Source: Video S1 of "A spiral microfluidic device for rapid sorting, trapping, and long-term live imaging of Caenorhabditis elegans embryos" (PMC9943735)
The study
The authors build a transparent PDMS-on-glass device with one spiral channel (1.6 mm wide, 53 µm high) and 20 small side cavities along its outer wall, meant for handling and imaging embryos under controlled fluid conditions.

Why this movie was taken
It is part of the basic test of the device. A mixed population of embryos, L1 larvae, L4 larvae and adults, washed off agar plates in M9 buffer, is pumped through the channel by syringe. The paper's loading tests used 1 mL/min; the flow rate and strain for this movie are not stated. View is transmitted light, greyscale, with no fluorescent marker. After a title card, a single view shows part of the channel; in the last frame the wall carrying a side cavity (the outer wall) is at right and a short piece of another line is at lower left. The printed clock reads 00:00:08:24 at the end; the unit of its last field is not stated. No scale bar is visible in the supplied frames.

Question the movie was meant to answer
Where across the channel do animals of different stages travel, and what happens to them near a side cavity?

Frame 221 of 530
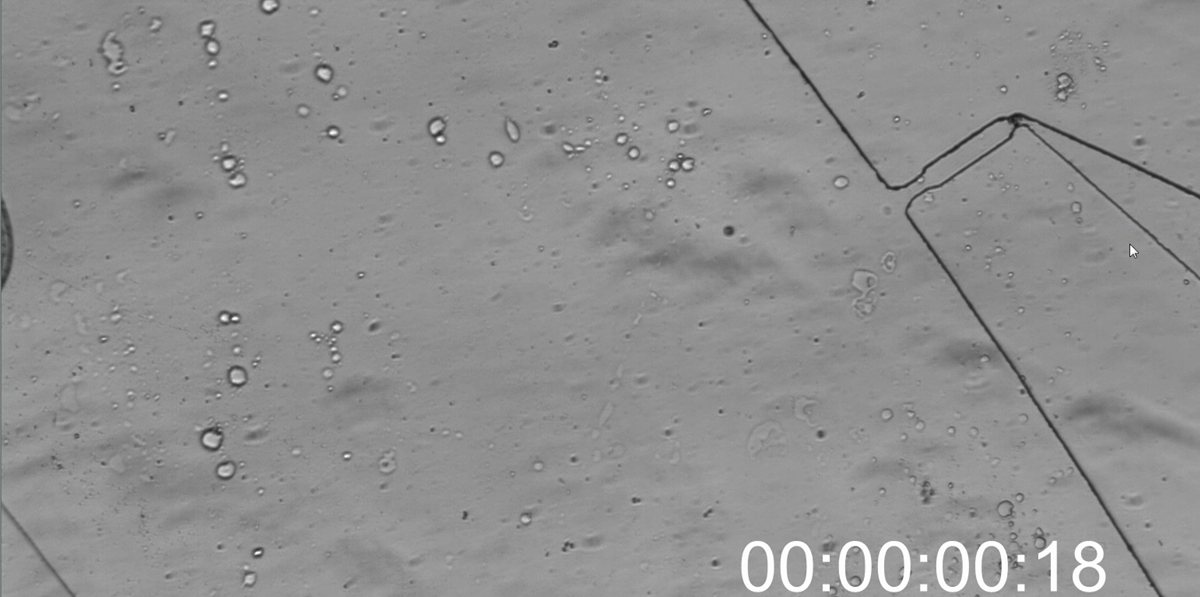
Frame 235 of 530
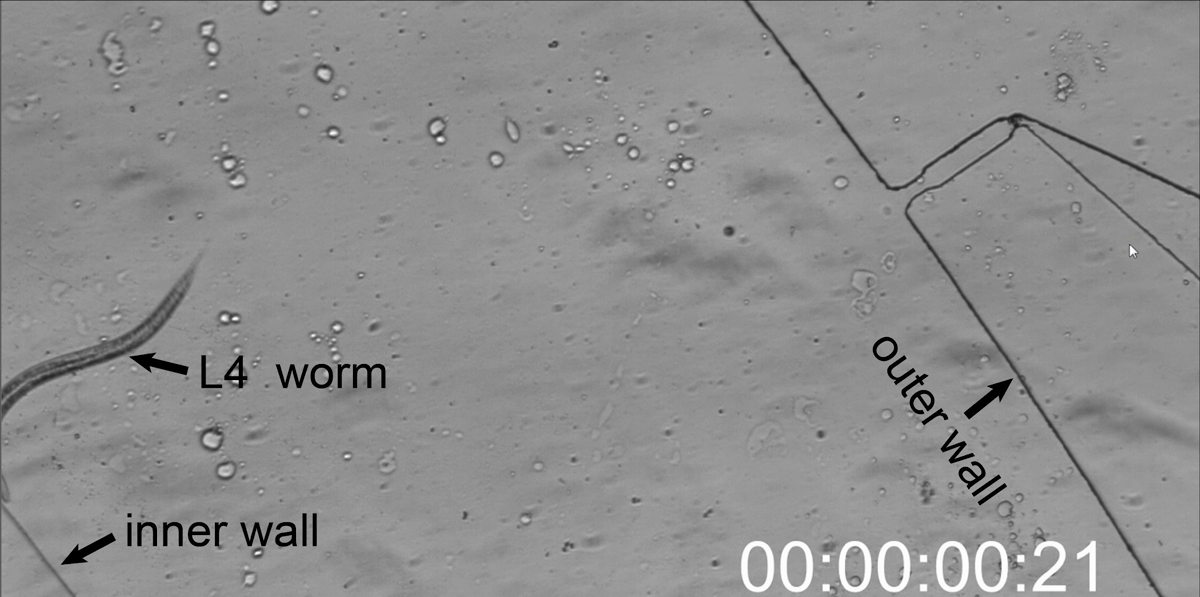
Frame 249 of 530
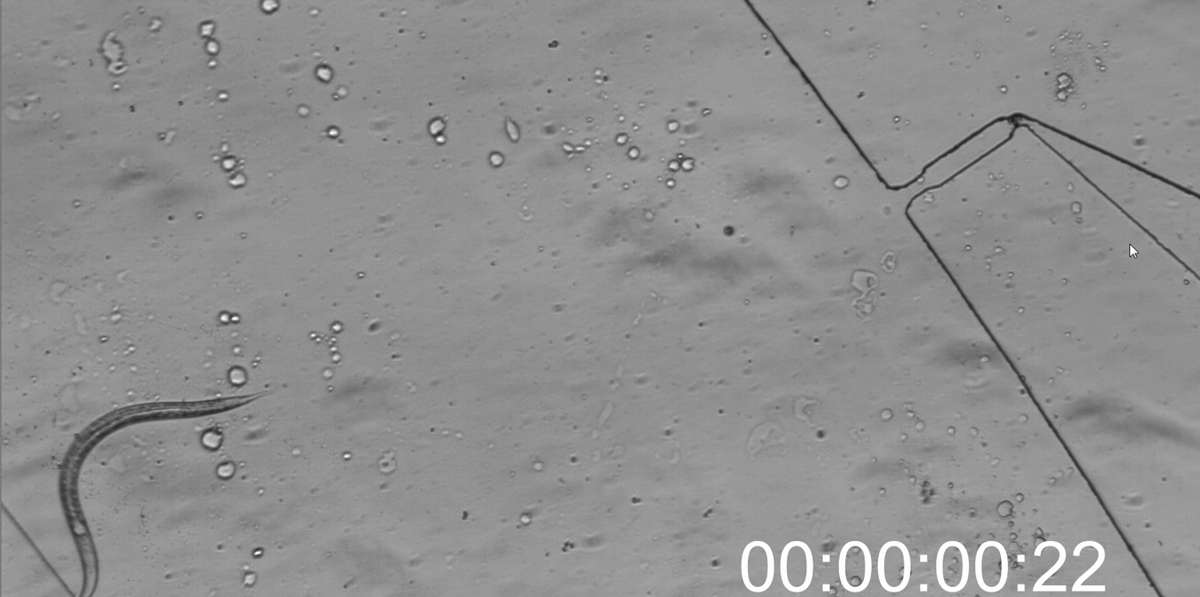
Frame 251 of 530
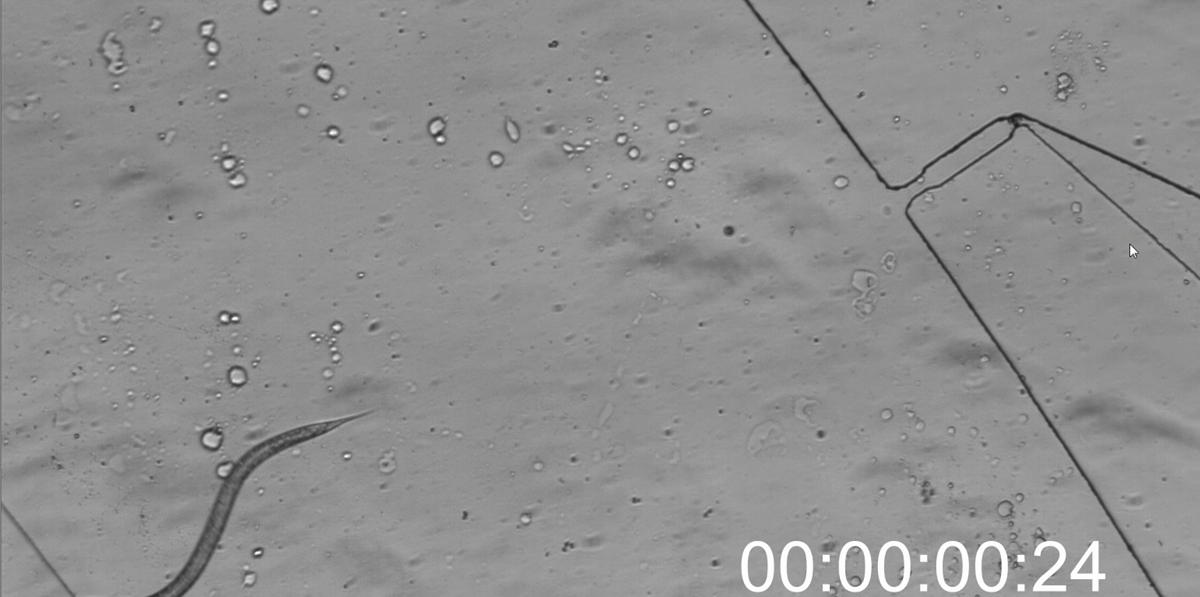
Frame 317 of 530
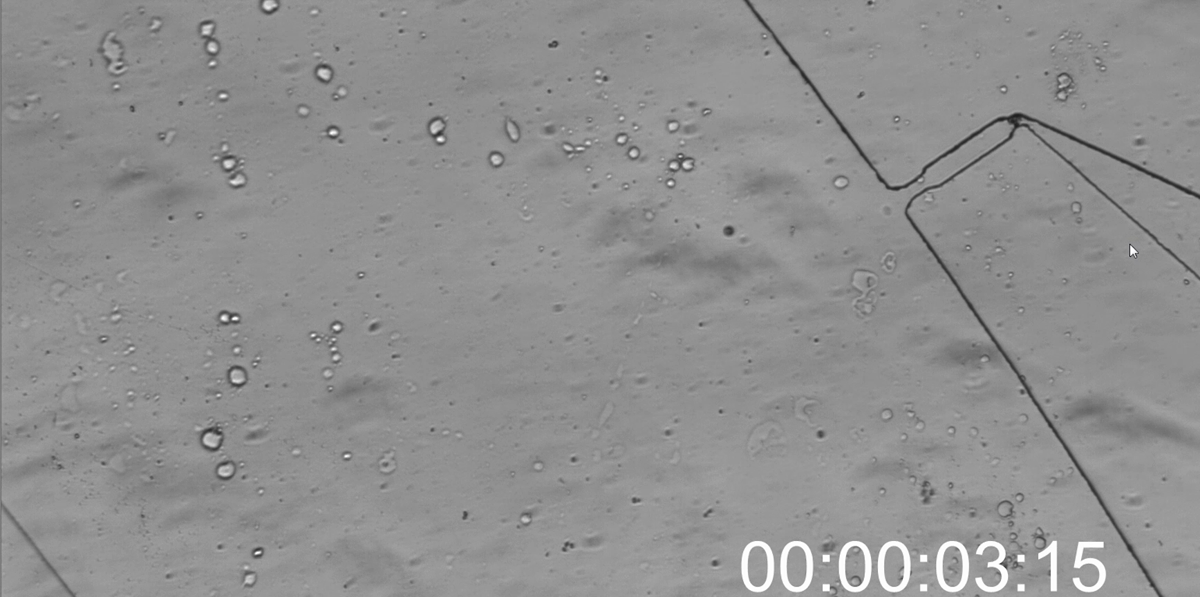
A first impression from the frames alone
The observed speeds are too low for inertial or curved-channel sorting unless playback was slowed. Seen: animals and specks move at about 1.2-5 mm/s if the channel is 1.6 mm wide and the clock is real time. Inference from the stated dimensions: mean flow at 1 mL/min would be about 0.2 m/s, with Reynolds number about 20; at 2 mm/s it is about 0.2. Established: inertial lift and Dean flow become weak at such values. The separation of worms and embryo here would then have been set upstream, by entry position, by wall contact or by drainage.

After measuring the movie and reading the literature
Worm-sorting chip filmed in slow, briefly reversing flow
In the one movie meant to show a spiral channel sorting worms from embryos, everything tracked in the main channel moves at about 1.6-3 mm/s, roughly a hundredth of the speed implied by the paper's loading flow rate, and specks once run backwards for about a second, so the sorting force the paper invokes was probably negligible while this clip was filmed.

What cannot be tested comes first. The movie holds one L4, one adult and one embryo, with no flow-rate series, no inlet or outlet view and no acquisition record. It can say how fast things moved, not what sorted them.

Seen. The walls are 914 px apart, 1.75 um per pixel for a 1.6 mm channel; embryo size and the scale bar agree. The clock counts frames and rolls over at 25. Ten of ten tracked movers in the open channel average about 1.6-3.1 mm/s; 1 mL/min would average 197 mm/s. The first reader's speeds hold, although most specks are stuck. The embryo's final step into the cavity is faster, but may hide a cut.

Is it slow motion? Two of two worms flex with a half-cycle of five to six frames, about 2-2.5 cycles per second, matching normal swimming. This is only about one cycle each, with frames lost at freezes, but a hundredfold slowing would require over 200 Hz. The authors label S2 '0.5x speed' but not this movie, and the camera at its nominal rate would allow only 23-37 mm/s. S2's single embryo, corrected for the label, moves at about 7 mm/s on an uncalibrated scale.

Once, the flow seems to reverse: one speck moves upstream for 22 frames, a fainter one has five upstream detections, and a speck returns on nearly the same path. The outer wall sits up to 0.3 um inward over the same period. Wall shifts also occur without a seen reversal, so they are weak support. No mirrored playback was found, but without a positive control.

Inferred. At 2-3 mm/s the Reynolds number is 0.2-0.3. Published fits that differ about tenfold, extrapolated, give 3-74 um of sideways drift, small against 1600 um. Dean sorting was therefore probably not operating appreciably during filming.

Untested. Faster earlier flow, chance, swimming, confinement (adult 61-66 um wide in a 53 um high channel) and drainage could each have set the positions. One embryo in each of two movies shifts toward the wall near a cavity.

The paper gives no flow rate for this movie in text, Figs 1-2 or supplement text; supplement images could not be seen. Its 1 mL/min statistics are not contradicted. The nearest known work, PMC5651805, already shows Dean velocity falling steeply with speed; what is left as new is only the regime in which this demonstration was filmed.

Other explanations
1. Footage slowed about a hundredfold, true flow 1 mL/min: under 5%. For: it is the only loading rate stated. Against: swimming rhythm in 2 of 2 worms, camera limit, no speed label. A modest slowing (up to about twofold) is not excluded and would not change the conclusion.
2. Animals positioned during faster flow before filming, with pump stop or residual flow at filming: about 40%, untested. For: unsteady, reversing flow. Against: no fast phase is shown.
3. Positions set by chance entry, confinement, swimming or drainage, in some mix: about 50%, untested. For: adult projected width 61-66 um against a 53 um high channel, L4 38-42 um; embryo distance from the outer wall falls from 0.138 to 0.070 of the width near the cavity (1 embryo), and in S2 from 91 to 50 px, mostly while passing an occupied cavity (1 embryo). Against: wall geometry may share in this, and drainage alone does not put worms at the inner wall. The adult's trailing end lies about 0.57 of the width from the outer wall in frame 384, so it is not confined to the inner edge.
4. Dean sorting works even at these speeds: under 5%.
5. Reversal is a clip played backwards: about 15%. Against: no mirrored noise (no positive control), unequal speed profile, wall movement. For: the movie is edited, and the return path lies close to the first path.

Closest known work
Nearest: PMC5651805 (opened passages): Dean velocity rises steeply with Dean number, measured at 0.15-0.74 m/s in one device; same physics, no worms, no such low speed. PMC9943735 (source, opened): same movie, claims Dean sorting, gives no speed for it. PMC13031336 (opened passages): bead position in a spiral depends on flow rate; its 'reduced' rate is 50 mL/h (about 833 uL/min) in channels 200-350 um wide. PMC2729753 (opened passages): wild-type thrashing over 4 per second. PMC9412985 (search opening only): same camera model used at 200 fps. Left as new: only that this particular demonstration was filmed at about 2-3 mm/s with one apparent reversal. No paper re-analysing this device was found in six searches.

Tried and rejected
Hundredfold slow motion: rejected by swimming rhythm and camera limit. Mirrored splice: no anti-diagonal in the frame-noise matrix, but no positive control for a re-encoded copy. Stage drift as cause of the wall movement: interior shift is much smaller over 285-335, but at 480-530 it is shared, so the wall signal alone does not prove a pressure change. Automatic tracks along the wall at frames 300-317 were discarded as edge artefacts. Bulk cross-correlation gave 59 px/frame but is dominated by a few movers. The 433-434 jump was not used as a speed. Dean drift at the nominal 1 mL/min came out at 51-1027 um depending on fit and radius, so I make no claim about whether the device sorts at that rate. First script failed on a missing module.

